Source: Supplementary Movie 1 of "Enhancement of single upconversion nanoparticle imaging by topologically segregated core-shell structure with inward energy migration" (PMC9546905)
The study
The authors make lanthanide-doped upconversion nanoparticles about 17 nm across, which absorb near-infrared light and emit visible light. They vary how the absorbing (Yb) and emitting (Er) ions are arranged in core and shell, measure the brightness of single particles, and test them as probes in cells.

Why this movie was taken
It is a test of particle tracking in live U2OS cells (human cancer cell line). Cells were incubated for 4 h with Lu0.9Er0.1@Yb@Lu particles coated in dense silica, washed, and imaged by wide-field microscopy (100x oil objective, 976 nm laser). Grey signal is the particles' luminescence; there is no cell, membrane or organelle marker. Single panel. The green asterisks appear to mark the current positions of two tracked particles, and the blue and orange lines their accumulated paths (the paper does not explain these overlays). The stated time resolution is 10 frames per second; a clock in seconds is printed above the image and reads 199.8 s at the end. A figure toolbar covers it in the first frame. Scale bar 5 µm.

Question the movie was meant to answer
Can single particles be followed over time in living cells, and how do they move?

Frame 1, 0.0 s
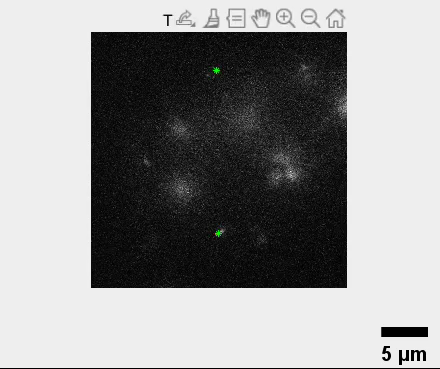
U2OS cells take up silica-coated nanoparticles of this kind mainly by endocytosis. In other work on cultured cells, cargo caught in membrane pits moves into early endosomes, which mature and fuse into late endosomes and lysosomes over tens of minutes to hours. Dynein and kinesin haul these vesicles along microtubules in runs of around a micrometre per second, broken by pauses in which the vesicle jiggles within the crowded, actin-rich cytoplasm. After 4 h of uptake and a wash, many particles here are therefore probably inside endosomes or lysosomes, so a moving spot would report its carrier's motion. Particles still stuck to the plasma membrane or glass remain possible, since no membrane or organelle is marked.

At the start, the cells hold particles in scattered, unequal groups across a field about 27 µm wide. One cluster resolves into several neighbouring bright centres, as expected if vesicles carry multiple particles, while the broad hazes are probably particles above or below the focal plane. The two tracked particles, about 17 µm apart, lie away from these groups. The lower marker lies about half a micrometre beside a small, compact spot; the upper one is where signal is very faint. Neither has a path yet, so the test is whether each diffuses, stays confined or is transported.

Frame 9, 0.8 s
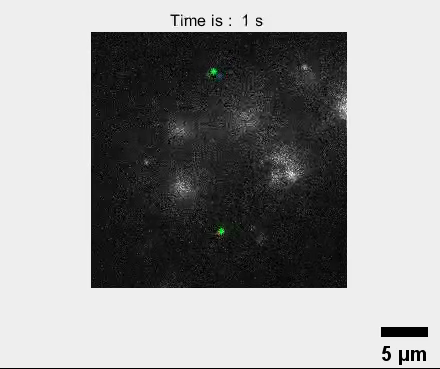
By 1 s on the movie's clock, neither tracked particle has made a sustained directed run, and the larger particle groups have held their places. That suggests vesicles paused or caged in crowded cytoplasm, although particles stuck to the membrane or glass would look the same this early.

The upper particle's track goes out about 0.8 µm by 0.6 s, then returns most of the way, ending about 0.3 µm from its start. A motor-driven carrier would more likely keep its heading. The reversal suggests random movement, but such large steps are fast for endosome jiggling, and the signal is so faint that localization error could account for them.

The lower particle's track shifts about 0.4 µm toward the cluster side. Its marker now covers roughly the place where the compact spot already lay at the start, so the particle itself may hardly have moved. A longer path is needed to separate diffusion from confinement.

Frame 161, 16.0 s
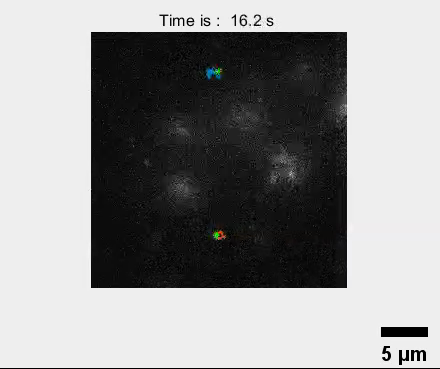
Both tracked particles behave as if held in small domains, wandering back and forth without being carried away. By 16 s the upper track spans about 1.4 µm and the lower about 1.2 µm, with little net gain and no sustained run. A free particle this small in fluid cytosol would probably have spread several micrometres, so a vesicle caged by actin and neighbouring organelles, or tethered to them, fits better. Membrane-bound particles and very slow diffusion remain possible.

The upper track forms two lobes. It spent nearly all of this time in the lobe farther from its start, and is now back in the nearer one. That could be a carrier shifting between two pockets, or the tracker switching between faint signals. The lower particle's track moved most in the first 7 s, then stayed within roughly 0.5 µm.

The larger groups keep their places, as expected of paused late endosomes or lysosomes. Their dimming at this instant is shared with the background and is only a brief flicker, not particle loss.

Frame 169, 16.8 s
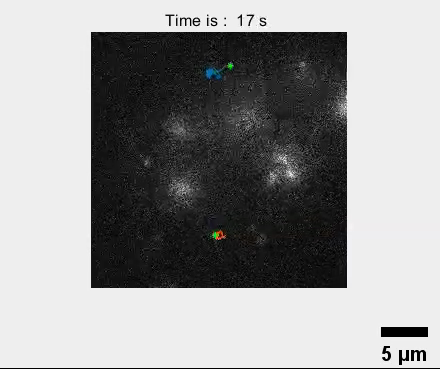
The upper particle leaves its small domain for the first time: its track jumps about 1.3 µm away from both lobes within 0.4 s, then holds within roughly 0.2 µm until 17 s. This weakens the earlier picture of stable caging and widens its range to about 2.6 µm. A vesicle could have slipped its cage or been pulled by a brief motor burst. However, the step averages at least 3.3 µm/s, above typical endosome runs. A single straight step followed by a stop shows no sustained transport, and the tracker switching to another faint signal could draw the same line.

The lower particle moves no more than about 0.2 µm, still consistent with a tethered or caged carrier. The larger groups return to the brightness they had just before the momentary dip, without moving. So no general change in focus or illumination sets this jump apart from the seconds before it.

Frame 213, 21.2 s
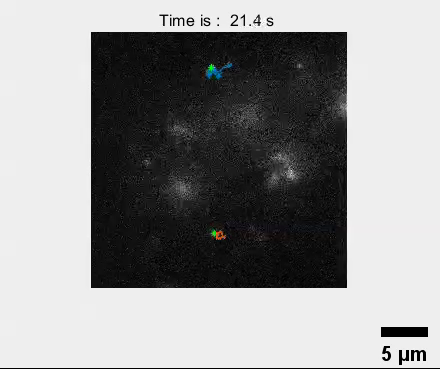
The upper particle comes back from its excursion, so it had not permanently left its domain. Its marker retreats about 1.6 µm from 17 to 18.6 s, passing an intermediate position on the outward path at 17.8 s. It then swings about 0.8 µm to the cluster side before reaching the lobes. Afterwards it creeps to the lobes' far side from the cluster and stays within about 0.4 µm from 19.8 s.

The return averages about 1 µm/s, within the usual range for dynein- or kinesin-driven endosomes, so a carrier that reversed could fit. The sideways swing weakens the case for a retrace along one microtubule; a vesicle pulled back by a tether, or random movement, could also do this. The intermediate position makes a tracker simply flipping between two fixed signals less likely, though the signal under the marker is still too faint to confirm it.

The lower particle stays within about 0.3 µm, as if tethered or caged. The larger groups also hold their places, so wholesale drift of the cell or stage cannot explain the return.

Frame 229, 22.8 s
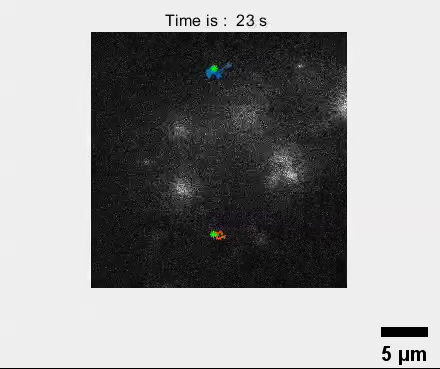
The upper particle has settled again after its round trip, jiggling in place with no new run. Its marker has stayed within about 0.4 µm on the lobes' far side from the cluster since 19.8 s, and between 22.2 and 23 s it steps about 0.3 µm out and back. A carrier that has paused, between motor runs or re-caged by actin and neighbouring organelles, would behave this way. With signal this faint, however, localization error could produce steps that small.

This dwell of about 3 s outside both lobes suggests the particle has several places to rest rather than one fixed cage, although the tracker may still be holding on to a different faint signal.

The lower particle shifts by less than 0.2 µm, still as if tethered or caged. The cluster's bright centres and an untracked compact spot about 9 µm from the upper particle also keep their places, so most particles remain in slow or held carriers over this interval.

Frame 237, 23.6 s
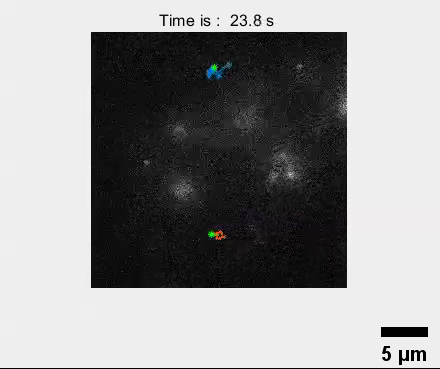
Both tracked particles are still held locally, with no directed transport starting. The upper one steps about 0.35 µm toward its earlier excursion by 23.4 s and is almost all the way back at 23.8 s, repeating its earlier out-and-back jiggle. A vesicle rattling in a loose cage or pulled back by a tether would fit, as would localization error on such faint signal.

The lower particle shifts about 0.2 µm away from the cluster side, to the outer edge of its track, which now spans about 1.5 µm. Its position has been slipping this way since about 13 s, so its carrier is probably creeping through the cytoplasm or its cage is deforming, though each single step is within localization error.

The larger groups stay put, and their dimming is a brief flicker shared with the background. The untracked compact spots on either side keep their places, so it gives no sign of carriers changing depth.

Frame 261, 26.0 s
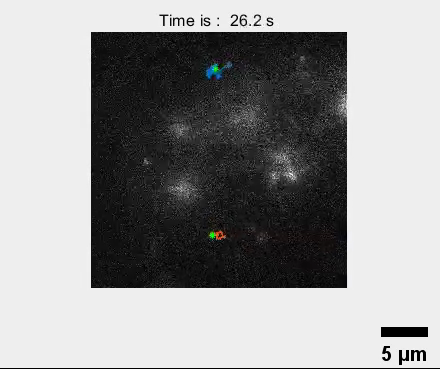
An untracked carrier, the compact spot about 9 µm from the upper particle, begins to move in earnest. It had only crept about half a micrometre toward the upper particle since the start. Now it shifts about 0.7 µm away from the cluster by 26.2 s, moving, nearly stopping from 24.6 to 25.4 s, then moving again the same way. A vesicle hauled in stop-and-go bursts along a microtubule would fit the kept heading. Its average of about 0.3 µm/s is slow for an uninterrupted motor run, however, so random movement or local cytoplasmic flow remain possible. Stage drift does not explain it, since the larger groups and the other compact spot stay put.

The upper particle keeps rattling: it steps about 0.5 µm farther from the lobes by 24.2 s, returns, then steps about 0.5 µm back toward them at 25 s, as in a loose cage or from localization error. The lower particle fluctuates by about 0.35 µm but keeps the outward ground it has gained, so slow creep remains likely.

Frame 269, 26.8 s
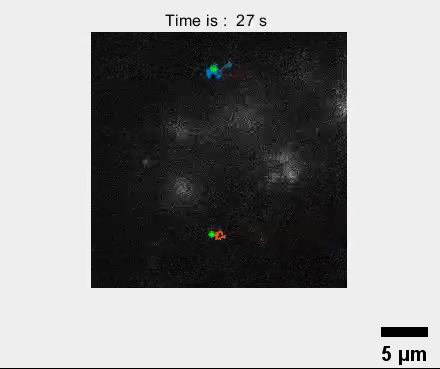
The untracked carrier speeds up and runs farther from the cluster, which strengthens the case for transport. It covers about 0.5 µm in 0.8 s, roughly 0.6 µm/s, with the same heading as its earlier bursts. Its spot becomes elongated along the path at 26.6 s and very faint by 27 s. That pace suits a vesicle hauled by dynein or kinesin along a microtubule. The smear and loss of brightness probably come from fast movement, with a change in depth also possible, and are not evidence of particle release. The larger groups dim at the same instant as the background, which further hides an already weak spot.

Both tracked particles remain held over this 0.8 s. The upper marker moves only about 0.2 µm and the lower less than about 0.2 µm, near the outer edge of its track, so neither carrier starts a run. Steps this small fit a caged or tethered vesicle, but are also within plausible localization error. The compact spot on the far side of the field stays in place, so the run is not stage drift.

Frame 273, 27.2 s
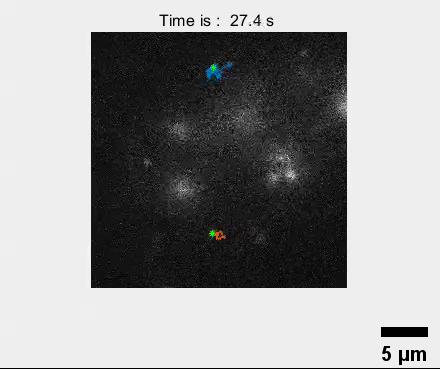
The untracked carrier keeps running rather than pausing: its weak compact spot is seen again about 0.2 µm farther along the same line after 0.4 s, about 10 µm from the upper particle. Its faintness a moment ago therefore did not end the run, and the kept heading makes stop-and-go hauling along a microtubule the likeliest reading. The larger groups return to their usual brightness at the same time without shifting, so part of the spot's brief disappearance was a flicker shared by the whole movie.

Neither tracked particle starts a run. The upper marker moves about 0.1 µm, and the lower about 0.2 µm back toward its own track, too little to show whether its slow outward creep has stopped. Vesicles held by a tether or an actin cage would do this, but steps this small are also within plausible localization error.

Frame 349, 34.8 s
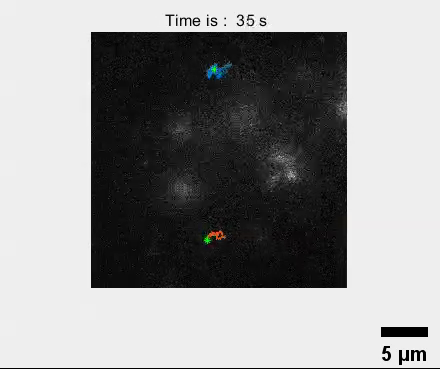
The untracked carrier travels on toward the field's edge, which strengthens the case for transport. Its faint spot moves farther from the cluster throughout, about 2.5 µm in 7.6 s: roughly 0.5-0.6 µm/s until 29.8 s, then about 0.2 µm/s on a bent path. A motor-hauled vesicle that slows or pauses fits, although local flow could also carry it.

The lower particle also makes clear progress outward. It edges away from the cluster to 33.8 s, then moves about 0.5 µm in the final 1.2 s. Its cage may be yielding, or a slow pull may have begun.

The upper particle hops about 0.85 µm toward its earlier excursion by about 33 s and is back by 35 s, as in a loose cage or from tracker switching. The compact spot on the far side of the field fades in place from about 29 s while the larger groups keep their brightness, so its carrier has probably moved in depth. The larger groups stay put, so stage drift explains none of this.

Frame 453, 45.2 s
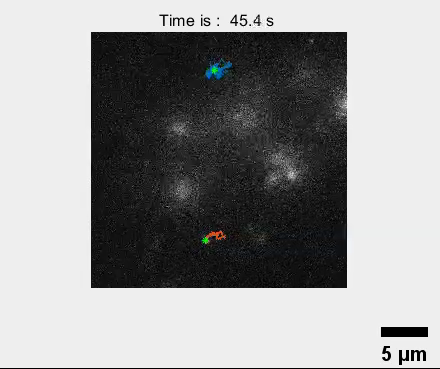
The untracked carrier near the field's edge stops travelling outward and reverses. It inches about 0.3 µm onward and holds until about 42 s, then comes back about 1.3 µm toward the upper particle by 45.4 s. About 1 µm of this falls in the last 1.6 s, roughly 0.6 µm/s. The spot stays faint but can be followed throughout. A pause then reversal fits a vesicle carrying opposing dynein and kinesin: in reconstituted vesicles with both motors, tug-of-war pauses lead to reversals without other regulators (PMC10662051). It also weakens steady local flow as the cause.

The lower particle's outward move has stalled: it stays within about 0.3 µm, as if re-caged or tethered at a new place, rather than pulled steadily.

The upper track adds a thin spike about 1.4 µm in a new direction between 36.6 and 38.6 s, then resumes jiggling within about 0.6 µm. A loosely caged carrier or a brief tracking error on the faint signal could draw this.

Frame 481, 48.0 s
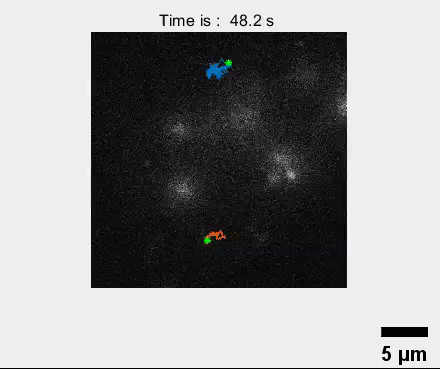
The upper particle makes its steadiest one-way move so far, as if its carrier has left its resting area for a short run. Its marker travels about 1.7 µm out along the arm of its earlier excursion, in successive steps of roughly 0.2 to 0.6 µm, and is near the arm's tip by 48.2 s. Following the same route again fits a vesicle on one microtubule, and several intermediate positions weaken the idea of a tracker flipping between two fixed signals. The average, about 0.6 µm/s, suits a motor run with pauses, though random movement could still cover this distance and the particle's signal remains too faint to verify.

The untracked carrier near the field's edge continues its return, about 1.1 µm toward the upper particle at roughly 0.4 µm/s, which strengthens the case for a true reversal. The two move nearly toward each other while the larger groups stay put, so neither drift nor a shared flow explains both.

The lower particle shifts about 0.2 µm, still as if held at its new place.

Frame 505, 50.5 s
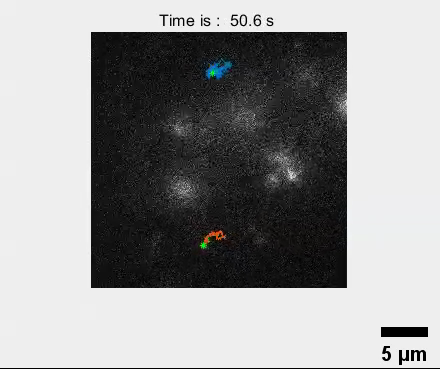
The upper particle's short run does not carry on into transport: it snaps back into its resting area. Its marker retreats about 1.8 µm along the same arm within 0.8 s, passing midway at 48.6 s, then jiggles within about 0.5 µm from 49 s. The return averages roughly 2 µm/s, over three times the outward pace. A vesicle pulled out slowly and then released against an elastic tether would fit, as would a fast opposing motor burst. Its signal is still too faint to rule out tracking error.

The lower particle resumes its outward move, which weakens the last note's view that it was held at a new place. It advances about 0.6 µm farther from the cluster in small steps, mostly keeping its heading. At about 0.3 µm/s this could be slow hauling with pauses, or a carrier creeping as its cage yields.

The untracked carrier near the field's edge, when visible, gains only about 0.4 µm toward the upper particle, so its return has slowed. The larger groups stay put, ruling out stage drift.

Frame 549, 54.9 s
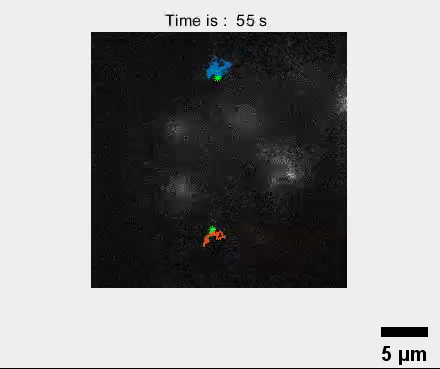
The lower particle's carrier reverses, and the reversal is its clearest directed move so far. It rests at its outermost point until 52.2 s. It then retraces its arm back toward the larger groups and continues about 0.6 µm onto new ground by 55 s. The return covers about 1.9 µm at roughly 0.7 µm/s, over twice the outward pace, with successive steps keeping a similar heading. A vesicle switching between kinesin and dynein on one microtubule would fit, and the earlier idea of a cage slowly yielding outward now looks less likely. Elastic recoil could explain the retraced part but not easily the overshoot.

The upper particle shows another brief excursion: it moves about 1.8 µm away from the larger groups by 51.8 s, is mostly back by 53 s, and ends about 0.7 µm nearer to them. Loose caging fits, though tracking error remains possible. The untracked carrier near the field's edge continues back toward the upper particle by about 1 µm at roughly 0.2 µm/s, extending its reversal. The larger groups stay put, so stage drift explains none of these motions.

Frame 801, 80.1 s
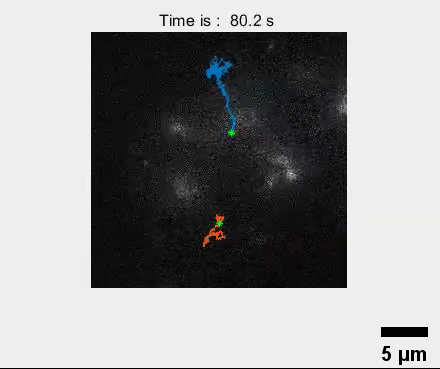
The upper particle's carrier leaves its resting area over this interval and makes the first sustained directed transport of a tracked particle, so the loose cage was only temporary. It travels about 6 µm toward the larger groups in 25 s in the same general direction. It covers about 1.4 µm by 59.4 s, slows, then speeds up to roughly 0.35-0.4 µm/s before 70 s and slows again. A long, narrow path with changes of pace fits a vesicle hauled along a microtubule with pauses. The mean, 0.24 µm/s, is slow for an uninterrupted motor run, so slow local flow remains possible, although motor-driven vesicles that pause reach medians of only 0.3-0.4 µm/s in vitro (PMC10662051). Such persistence makes random movement or flipping between fixed signals unlikely, and the larger groups hold their places.

The lower particle continues its own run about 1.7 µm to 63.4 s, well beyond where recoil would return it. It then wanders within about 1 µm, slipping partly back, as if paused or re-caged at a new site.

The untracked carrier advances about 1.3 µm toward the upper particle's old resting area by 60 s, rests there for nearly 10 s, and creeps about 0.6 µm more by 80 s. The three carriers' different headings and timing argue against one shared flow.

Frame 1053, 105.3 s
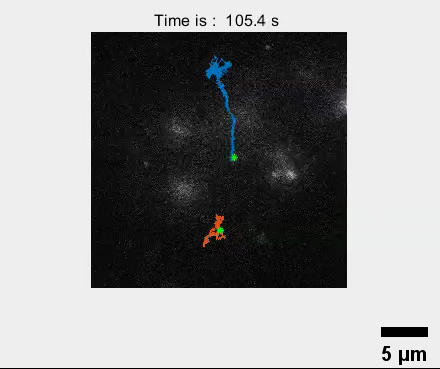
The upper particle's carrier nearly completes its long journey toward the larger groups, slowing gradually until it stops. It covers about 2.7 µm more along a narrow path, going from roughly 0.16 µm/s at first to 0.1 µm/s by 101 s, with no net advance after that. This is less than half its previous mean speed, and its evenness weakens the earlier picture of distinct runs and pauses, although short bursts could be averaged out. A motor-driven vesicle meeting growing resistance, such as crowded cytoplasm or opposing motors, would probably slow like this. Local cytoplasmic or actin flow that weakens along the way remains possible, as the larger groups keep their places.

The lower particle holds until about 88 s, then slips back about 0.8 µm, away from those groups. Until 101 s it goes the same general way as the upper particle, so a weak shared flow cannot be excluded for that part. About 40% of its slip comes after the upper has stopped and partly sideways, so it also moves independently. Its carrier probably remains loosely held, or is being hauled back slowly.

The untracked carrier moves about 0.9 µm onward by 95 s, then slips back 0.6 µm and rests. From about 90 s the groups and the background all dim by roughly a quarter without moving. That points to illumination, display or focus rather than particle loss.

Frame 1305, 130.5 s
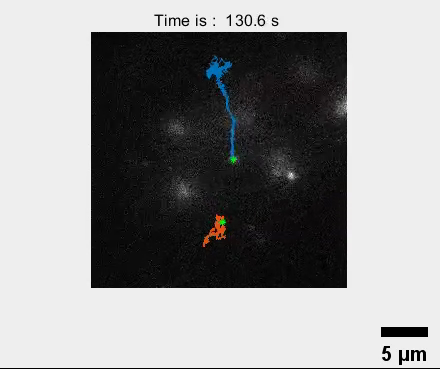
The upper particle's carrier stays parked where its long journey ended, so its slowdown was a real arrest rather than a brief pause. It remains within about 0.3 µm for 25 s, tighter than its early rattling. Luminescence now shows around its marker, which it did not during that rattling, so the track can be trusted more here. Firm tethering, docking or dense cytoplasm would fit, and a continuing local flow now looks unlikely.

The lower particle reverses again, which weakens the last note's idea of slow hauling back. After a sideways step of about 0.5 µm by 109.8 s and a slip of about 0.4 µm outward near 112 s, it creeps back toward the larger groups at about 0.04 µm/s, then gains about 0.5 µm after 126.6 s. Its carrier probably shuttles under opposing motors or wanders in a loose cage.

The untracked carrier leaves its rest near 115 s and travels about 2 µm away from the upper particle's old resting area by 127 s, while becoming very faint. The compact spot across the field fades too. Part of the cluster has blurred into haze by about 110 s, while its neighbour becomes a sharper point. Upconversion particles resist bleaching (PMC6471022). Such opposite changes across the field over the same period suggest a focus shift, though carriers changing depth independently remain possible.

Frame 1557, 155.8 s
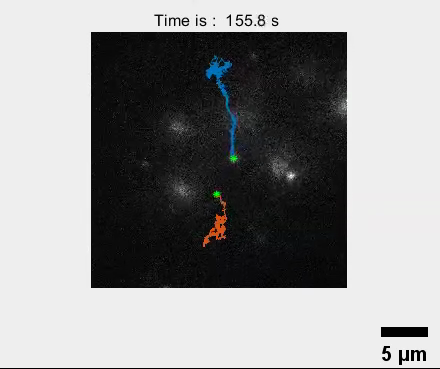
Two carriers make directed runs in this interval. The untracked one near the field's edge makes its longest fast run. From about 130 to 138 s it covers some 4.7 µm toward the upper particle's old resting area at roughly 0.6 µm/s, reversing its last outward trip. It then stops sharply and drifts back about 1 µm by 155 s. That speed, persistence and abrupt stop fit a motor-hauled vesicle on a microtubule well.

The lower particle's carrier also leaves its wandering site, so the loose cage or shuttling of the last note was only temporary. It advances about 3 µm toward the larger groups in bursts: slowly until 139 s, then about 1.5 µm by 143.4 s, at up to 0.4-0.5 µm/s. After a near-stop until 151.4 s, it covers a further 1.1 µm at about 0.3 µm/s, bending toward the hazy group on the far side from the bright cluster. The thin path with little backtracking fits hauling along a microtubule with a pause; the bend could be a curved or switched track.

The upper particle stays within about 0.3 µm although the lower comes within 4.2 µm of it, so a flow shared by both is unlikely. The compact spot across the field grows clear again in its earlier place, which favours focus or depth change, not lost emission.

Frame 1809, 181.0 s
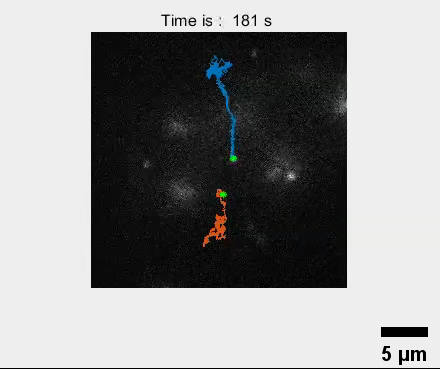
The lower particle's carrier stops after its burst of transport and settles into a new resting area. Over 25 s it stays within about 0.7 µm. It edges about 0.3 µm onward by 168.2 s, steps about 0.4 µm back toward the bright cluster's side by 172.6 s, then holds within roughly 0.2 µm. The bend toward the hazy group therefore does not continue, which weakens the idea that it had joined a track leading there. A vesicle that has detached from its motors, or is held by opposing ones, and then re-caged would fit.

The upper particle stays within about 0.3 µm, as firmly held as before, about 4 µm away. The untracked carrier also rests, so no visible run is under way.

Within the cluster, the blurred part gathers into a broad bright patch that peaks around 166-173 s and fades to haze by 181 s, beside its compact neighbour, which stays in place. The patch is wider than that neighbour and probably holds several carriers, so it need not be one earlier centre returning. The compact neighbour and the luminescence around the upper particle also weaken between about 170 and 180 s. A small focus or illumination change therefore probably contributes to the fading, alongside any movement of the carriers in depth.

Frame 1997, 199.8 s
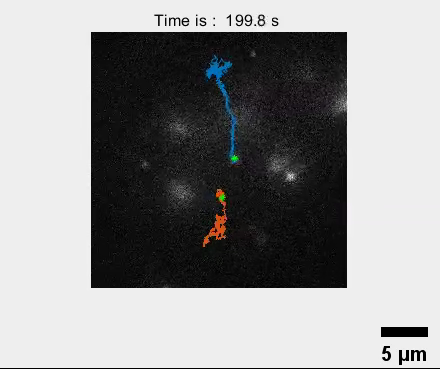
Both tracked carriers end the movie held at the sites they reached earlier, with no new run. Over the first 6-9 s they creep about 0.4 µm in the same direction, at only about 0.05 µm/s, the lower one slipping back along its own path. The cluster's compact centre, the compact spot across the field and the now resting untracked carrier stay put within about 0.2 µm, so stage drift is unlikely, and slow local movement of the cytoskeleton could carry both. The upper particle then returns about 0.4 µm, mostly after 196.6 s, while the lower stays near its new place, so any coupling does not last. Independent jiggling in loose cages fits as well. The upper particle's hold is slightly looser than the last notes suggested.

Across the movie, the tracked particles have gone from about 17 to 4 µm apart by alternating confinement with persistent runs, and the untracked carrier has run outward and back twice. That pattern fits endosomes or lysosomes hauled intermittently along microtubules better than free diffusion. With no organelle marker and weak signals, however, carrier identity and any shared destination remain guesses.

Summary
U2OS cells take up such particles mainly by endocytosis, and motors then haul the vesicles along microtubules between pauses. The carriers here are probably endosomes or lysosomes, though no organelle is marked. For about 55 s the upper tracked particle rattled within a few micrometres, with brief excursions that returned. Its carrier then moved about 6 µm toward the larger groups by 80 s, at a mean of 0.24 µm/s. It slowed over a further 2.7 µm, stopped near 101 s and stayed within about 0.4 µm to the end. The lower particle crept outward until about 50 s, reversed by 55 s and ran inward to 63 s. It then wandered, and advanced about 3 µm in bursts between 130 and 156 s before settling. An untracked carrier ran outward from about 24 to 35 s, reversed after 42 s and came back. It moved out again from 115 to 127 s, then made the longest fast run, about 4.7 µm at 0.6 µm/s from 130 to 138 s, and rested. The larger groups stayed in place throughout, which argues against stage drift. The two tracked particles went from about 17 to 4 µm apart.

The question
The movie answers this partly. Two positions are followed for 199.8 s, and they alternate between confinement (23 and 35 s) and directed transport (80.2 s, and the completed paths at 199.8 s). Net displacements are about 9.5 µm for the upper particle and 3.8 µm for the lower. The persistent narrow paths fit intermittent microtubule transport better than free diffusion. The authors present this movie as a directional example. In their less directional one, sixteen markers stay within about 2 µm of their starts for the first 200 s, so two tracks here do not give the usual behaviour. Whether each spot is one particle is not shown: a vesicle can carry several, and no intensity calibration appears. Luminescence around the upper marker shows only from about 105 s, and its step-to-step scatter falls from about 0.3 to 0.1 µm by then. Its quick jumps before 55 s may therefore include tracking errors. In the companion movie one track jumps onto a brighter neighbour. Motors, microtubules and carrier type are inferred, not seen.

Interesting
1. Both tracked carriers end nearer the middle of the larger groups, but the untracked one shuttles mostly along the field's edge. Gathering toward the cell centre by dynein is therefore only one possibility. Confidence is low with so few carriers and no cell outline. Centrosome, microtubule and LAMP1 labels, many more tracks, and nocodazole or dynein inhibition would test it.

2. The upper carrier changes from wide rattling before 55 s to a thin path, then slows smoothly to a stop near 101 s. It could have engaged a microtubule and then met crowding or opposing motors. Part of the narrowing may be better localization. The long run is fairly certain; its cause is not. Imaging with labelled microtubules and actin, plus actin disruption, would separate motor hauling from flow or caging.

3. Spots fade and return in place. The compact spot across the field fades from about 29 s while the groups keep their brightness, as if its carrier moved in depth. It partly recovers by 105 s and fades again by 121 s, near the time the untracked carrier dims and part of the cluster blurs while its neighbour sharpens. That second episode looks more like a focus shift. The blurred part returns as a broad patch around 166-173 s and fades by 181 s. Three-dimensional tracking with a fixed reference particle would separate the two.

